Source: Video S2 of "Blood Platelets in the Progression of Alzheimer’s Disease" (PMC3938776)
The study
The authors expose human and mouse platelets to synthetic amyloid-β (Aβ), the peptide that forms deposits in Alzheimer's disease, and test how it affects the platelets in culture, under flow and in living mice.

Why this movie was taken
It is the Aβ-treated half of a pair; Video S1 is the control with untreated donor platelets. Platelets from donor mice were labelled with the fluorescent dye DCF, incubated with 50 µg/ml soluble Aβ for 30 min, and injected into a vein of an anaesthetised wild-type C57BL/6J mouse. The common carotid artery was exposed and tied off tightly for 5 min to injure it. The vessel was filmed in the living animal by fluorescence video microscopy (20× water-immersion objective). The image is a single greyscale panel; the bright signal of interest is DCF in the donor platelets, and the recipient's own platelets are not labelled. No clock or scale bar is visible in the frames supplied, and the frame interval and exact time after injury are not stated for the movie.

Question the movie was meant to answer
How do platelets pre-treated with Aβ behave at the wall of an injured artery in a living mouse?

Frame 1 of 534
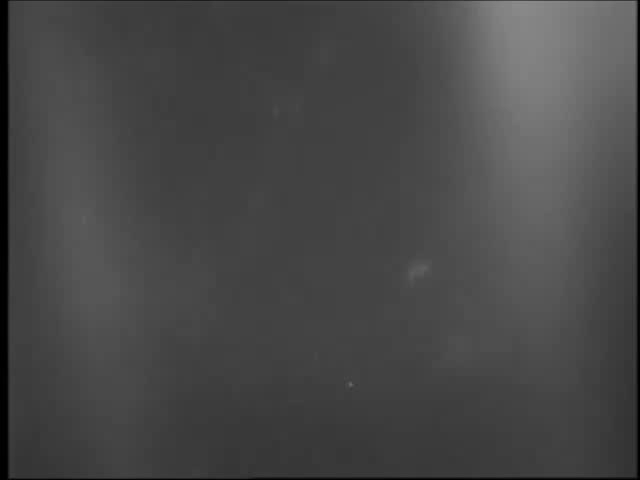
The carotid artery carries fast, high-shear blood over an endothelium that normally keeps platelets from sticking, partly by releasing nitric oxide and prostacyclin. Tight ligation damages that lining and, in other carotid studies, exposes collagen and von Willebrand factor. Platelet GPIb then catches von Willebrand factor and slows the cell, GPVI senses collagen, and activated integrins such as αIIbβ3 hold it firmly and bridge it to other platelets. This experiment asks whether 30 minutes with Aβ primes donor platelets for those steps, so that more of them stay at the wall. DCF reports only the donor cells, so a clot built by the recipient's own platelets would be invisible.

At this moment the injured segment carries few detectable donor platelets. The vessel lies between two hazy bands, probably its side walls and surrounding tissue, and its dim interior holds one compact point, about the signal expected of a single platelet, plus a larger blurred patch and a few fainter ones. The patch could be a small platelet cluster, or platelets out of focus or smeared by motion. One frame cannot separate attached cells from passing ones; those that keep their place against the flow will be the adherent ones. No large labelled thrombus is present.

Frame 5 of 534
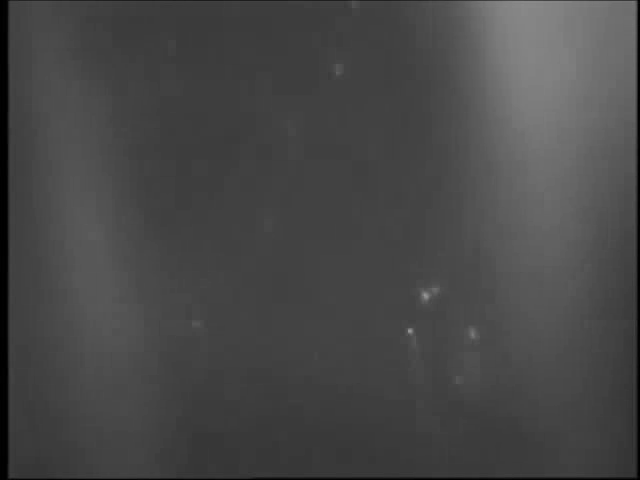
A small group of donor platelets probably sits on or near the injured wall, and the artery seems to have carried it into sharper focus. After no visible change at first, the blurred patch shifts a little along the vessel, spreads, then resolves into at least two touching bright points, about what a few adjoining platelets would give. That favours the out-of-focus cluster suggested earlier, though replacement by newly arrived cells isn't excluded. The hazy wall bands shift too, so pulsation or breathing could have moved the vessel.

Nearby, one donor platelet or tiny clump appears and almost keeps its place into the next frame, hinting at tethering. Others are visible only now, one with a faint tail along the vessel axis that suggests movement in the flow. The lone point seen at the start has gone, either swept away or out of focus. The higher count therefore can't yet be read as Aβ-driven recruitment; firm αIIbβ3-mediated adhesion would require cells to persist through further heartbeats.

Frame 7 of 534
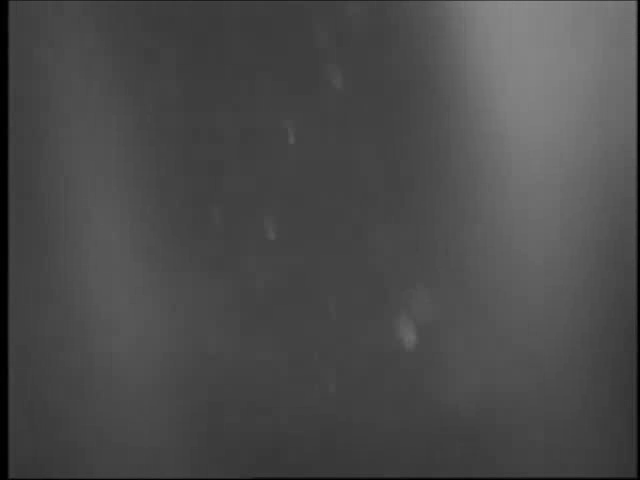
Several donor platelets now look attached to the wall, and the pulsing or breathing artery is probably moving them together. Five platelets or small clumps keep nearly the same spacing across this interval, the touching group among them, and shift along the vessel as a set, whereas free cells in carotid flow should scatter or vanish between frames. Their similar smears along one slanted axis now fit wall motion.

The cell with the tail is a different case. Its trail was several times longer than the midline platelets, which stayed compact in that same frame, so wall motion cannot explain it. It then stays beside the touching group, so it was probably a platelet slowing out of the flow and being caught; a second cell streaking past is the alternative. The group blurs while two fainter midline cells sharpen, as expected if a curved wall moves through the focal plane, so the blurring doesn't show platelets leaving or spreading. GPIb tethering or integrin-mediated adhesion could hold these cells, but this brief stability cannot distinguish them or show that Aβ caused it.

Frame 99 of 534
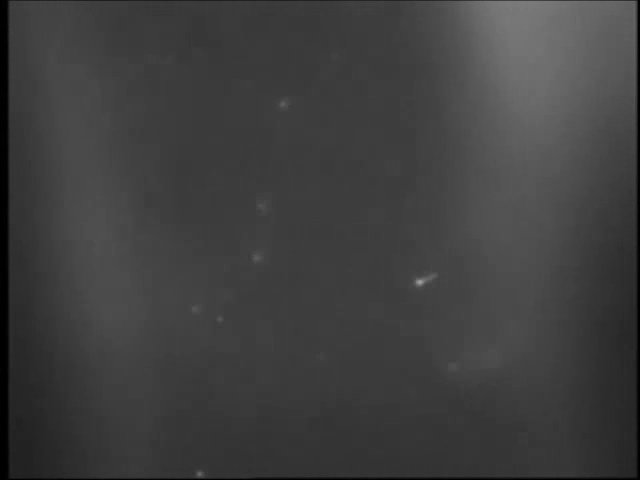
A few Aβ-treated donor platelets are now firmly held, because the injured wall keeps them in place through many cycles of vessel motion. The touching group and two midline platelets keep the same spacing, to within about a cell's width, whenever the wall returns to the same position. The midline cells disappear and reappear in place within a single cycle, so focus rather than detachment explains those losses. Resistance to arterial flow for this long favours integrin-mediated adhesion, probably αIIbβ3 stabilising an initial GPIb catch, although neither receptor is seen.

Recruitment is modest but real. A third midline platelet has joined the pair: its site was empty in earlier cycles while both neighbours were in focus. It first showed a little farther off around frame 53, probably slid along the wall toward them, and has held since about frame 59–65. Sliding on von Willebrand factor through GPIb before firm arrest is known from other work (PMC4284388). Other arrivals stayed only briefly, and the tailed cell caught beside the group is gone, so most contacts fail. The donor cells remain scattered, with no large thrombus.

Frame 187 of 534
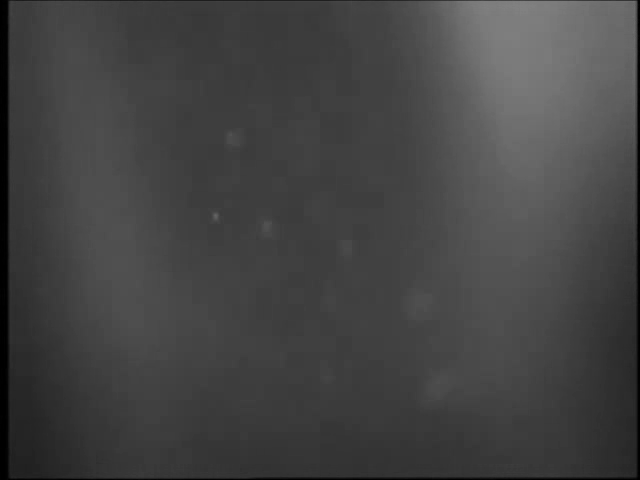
The injured artery is exchanging some of its Aβ-treated platelets while a small anchored set holds. At matching points in the motion, the touching group and one midline cell keep their spacing as they move with the wall, which argues against continuing slippage and favours integrin-supported anchorage. Two midline platelets that had resisted many cycles have gone. One vanishes at about frame 120 while its neighbours stay in focus; the other, the most recent arrival, loosens, shifts along the wall and is lost by about frame 180. Even long-held contacts can therefore fail.

Beside the faint, hazy patch a much brighter platelet has arrived, first clear around frame 173. It is several times brighter than the patch was in any earlier cycle, so recruitment explains it better than focus. It has already shifted from one edge of the patch to the other, as a cell sliding on reversible GPIb bonds would. Two platelets also land near the remaining midline cell and creep the same way along the vessel, presumably downstream. Donor platelets still form no large thrombus.

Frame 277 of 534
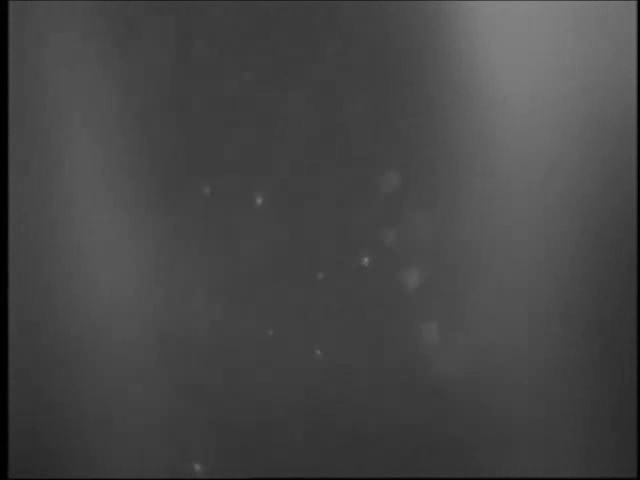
The injured wall is gaining Aβ-treated donor platelets, while older anchorages hold. The touching group, two platelets toward the opposite side and two fainter midline cells keep the same spacing as before, further supporting integrin-stabilised adhesion. The bright platelet that landed beside the hazy patch probably crept on toward the group, about twice the spacing of the group's two points, and stopped around frame 205. That sequence fits translocation on GPIb followed by integrin arrest.

Four more platelets then take up sites one after another between about frames 208 and 245, forming a loose row along the group's side and just inside it. All return to these sites cycle after cycle, although their places were empty at the same focus earlier, so this gain is recruitment rather than focus. One of them is still creeping slowly along the vessel, in the same direction as the earlier slide. The short-lived midline arrivals seen before have gone. The donor cells remain separate, suggesting adhesion outpaces donor-platelet aggregation; unlabelled recipient platelets could still bridge them.

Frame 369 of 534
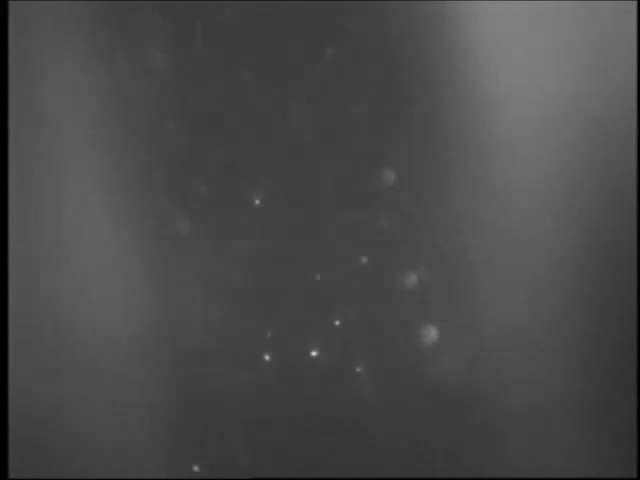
The injured artery is accumulating Aβ-treated donor platelets, and two of them have visibly joined. Around frame 287 a second platelet lands beside the bright one next to the touching group, creeps up to it and touches it by about frame 312; by about frame 340 the two are one spot. That spot now carries roughly twice its earlier total signal while the touching group's is unchanged, so it gained a labelled partner rather than better focus. αIIbβ3–fibrinogen bridging is the likely bond, though both cells could instead be gripping the same patch of matrix.

Most earlier platelets hold their sites, but one in the row beside the group was lost around frame 293. Three or four additional platelets sit among midline cells that were already in focus before, and another holds on the opposite side. Two have kept their midline sites for many frames; the others have only just slid in. This is the largest number of held donor cells so far, still mostly singles, with no large labelled thrombus. Whether Aβ drives the gain depends on the control.

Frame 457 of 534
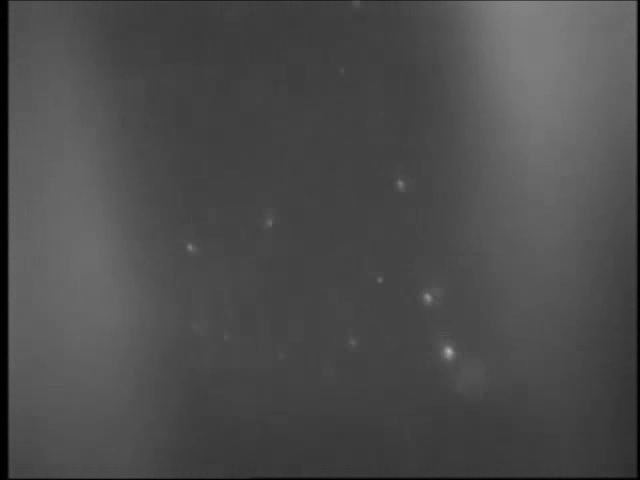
The injured artery keeps its long-held Aβ-treated platelets but loses some recent arrivals, so net accumulation has slowed. Compared at the same wall position, the touching group, its bright neighbour, the opposite-side platelets and several older midline cells occupy their former sites, consistent with integrin-stabilised adhesion. At least three midline platelets that were in focus last time are missing although cells around them remain visible, so they probably detached. A bright cell does settle close to a dimmer midline neighbour, but only for about five frames around frame 452, and it has gone by now. Such turnover fits young contacts that rely on reversible GPIb tethering.

The bright neighbour keeps its doubled signal in one compact point, so the two joined platelets have stayed together. Beside it, the hazy patch has gained a bright platelet that arrived around frame 414, slid a short way and then held. The sharper points there therefore reflect recruitment as well as focus. Donor aggregation remains local, with no large labelled thrombus.

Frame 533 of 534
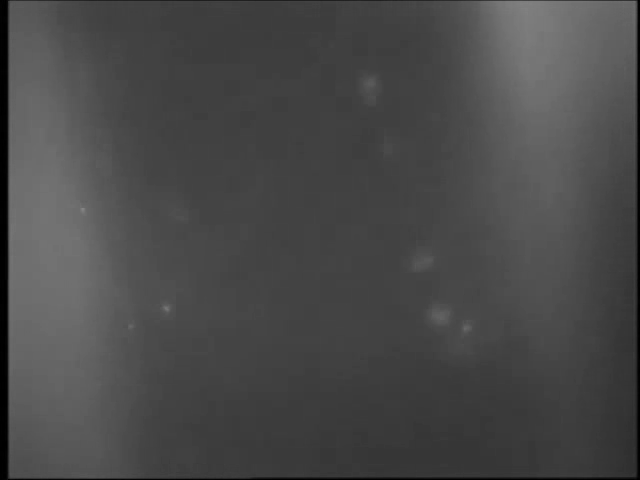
The injured artery is recruiting Aβ-treated donor platelets again after the lull. Two adjoining platelets now extend the row on the touching group's side, at a site still empty around frame 504 while their nearest neighbour was in focus. They move with the wall through repeated cycles and blur now only because the focus favours the side walls. They first looked like one point and later separated into two without a clear rise in total signal, so they probably arrived together. They have crept along the vessel in the same direction as earlier newcomers, so their contact is not yet fixed.

Two more platelets hold new midline sites near the bright neighbour for several cycles, and one on the opposite side has stayed since about frame 485. One midline cell that had held for well over a hundred frames disappeared around frame 470, so turnover continues. The touching group, bright neighbour, small cluster and several older cells keep their relative positions, consistent with integrin-stabilised anchorage. The movie ends with lasting adhesion as scattered singles and tiny clusters, without a large labelled thrombus. Unlabelled recipient platelets could add hidden bulk.

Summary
Ligation injury probably lets flowing platelets tether through GPIb to von Willebrand factor, then hold firmly through activated integrins such as αIIbβ3. The movie shows the attachment, not the receptors. The touching group stays at the wall from frame 1 to the end and one midline platelet from about frame 10, moving with the pulsing or breathing vessel. Early recruitment is slight, and two midline platelets that had held for many cycles are lost by about frame 180. From about frame 173 to 245 a bright platelet and then four more take up sites, forming a loose row on the group's side. Around frames 287–340 another lands, creeps against the bright one and joins it, doubling the signal at that site. Held donor cells reach a first peak near frames 360–390, fall back as several midline cells leave, then rise again from about frame 485 with an adjoining pair and three singles. Donor cells remain singles and tiny clusters, with no large labelled thrombus.

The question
The movie answers this partly. Aβ-treated platelets attach to the injured artery one by one, often slide a short way before stopping, and many then resist the flow, while others let go. Bright sites occupied over successive cycles rise from about three early on to about nine or ten at the peak. In the paired control movie the few sites labelled at the start also hold to the end, and other cells pass or pause, but no new bright site becomes lasting. Firm holding therefore isn't special to Aβ; the continued gain of new held cells is what differs. This agrees with other work in which Aβ1-42 activated αIIbβ3 and supported platelet adhesion under flow (PMC6441506). One artery each, with unmatched views, focus and circulating cell numbers, cannot prove that Aβ caused the difference or size it. Recipient platelets are invisible, so total thrombus size is unknown.

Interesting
1. Newcomers creep along the wall in one common direction, presumably downstream, then stop or vanish; established cells mostly do not move (for example frames 187–205 and 287–340). This fits GPIb translocation, which other work finds insufficient for firm adhesion (PMC4284388), followed by integrin arrest. Confidence is high for the creep and moderate for the cause. GPIb or αIIbβ3 blockade, with flow direction recorded, would test which bond sets each phase.

2. New platelets extend a loose row along one side (frames 187–534), and one joins a cell already held there. Exposed matrix, local shear or unlabelled recipient platelets could guide them. Confidence is high for the row and low for its cause. Labelling recipient platelets, collagen and von Willebrand factor, with flow mapping, would separate these.

3. Tissue outside one vessel edge roughly doubles in brightness from about frame 190, while the lumen and the opposite edge change much less. Attached platelets, including one near that edge, stay at nearly the same positions, so drift of the whole vessel is unlikely. Shifting out-of-focus tissue or leaked dye or plasma could explain it; the matching edge in the control stays flat. Confidence in a leak is low. A second-colour plasma tracer, plus an injured vessel without labelled platelets, would test it.

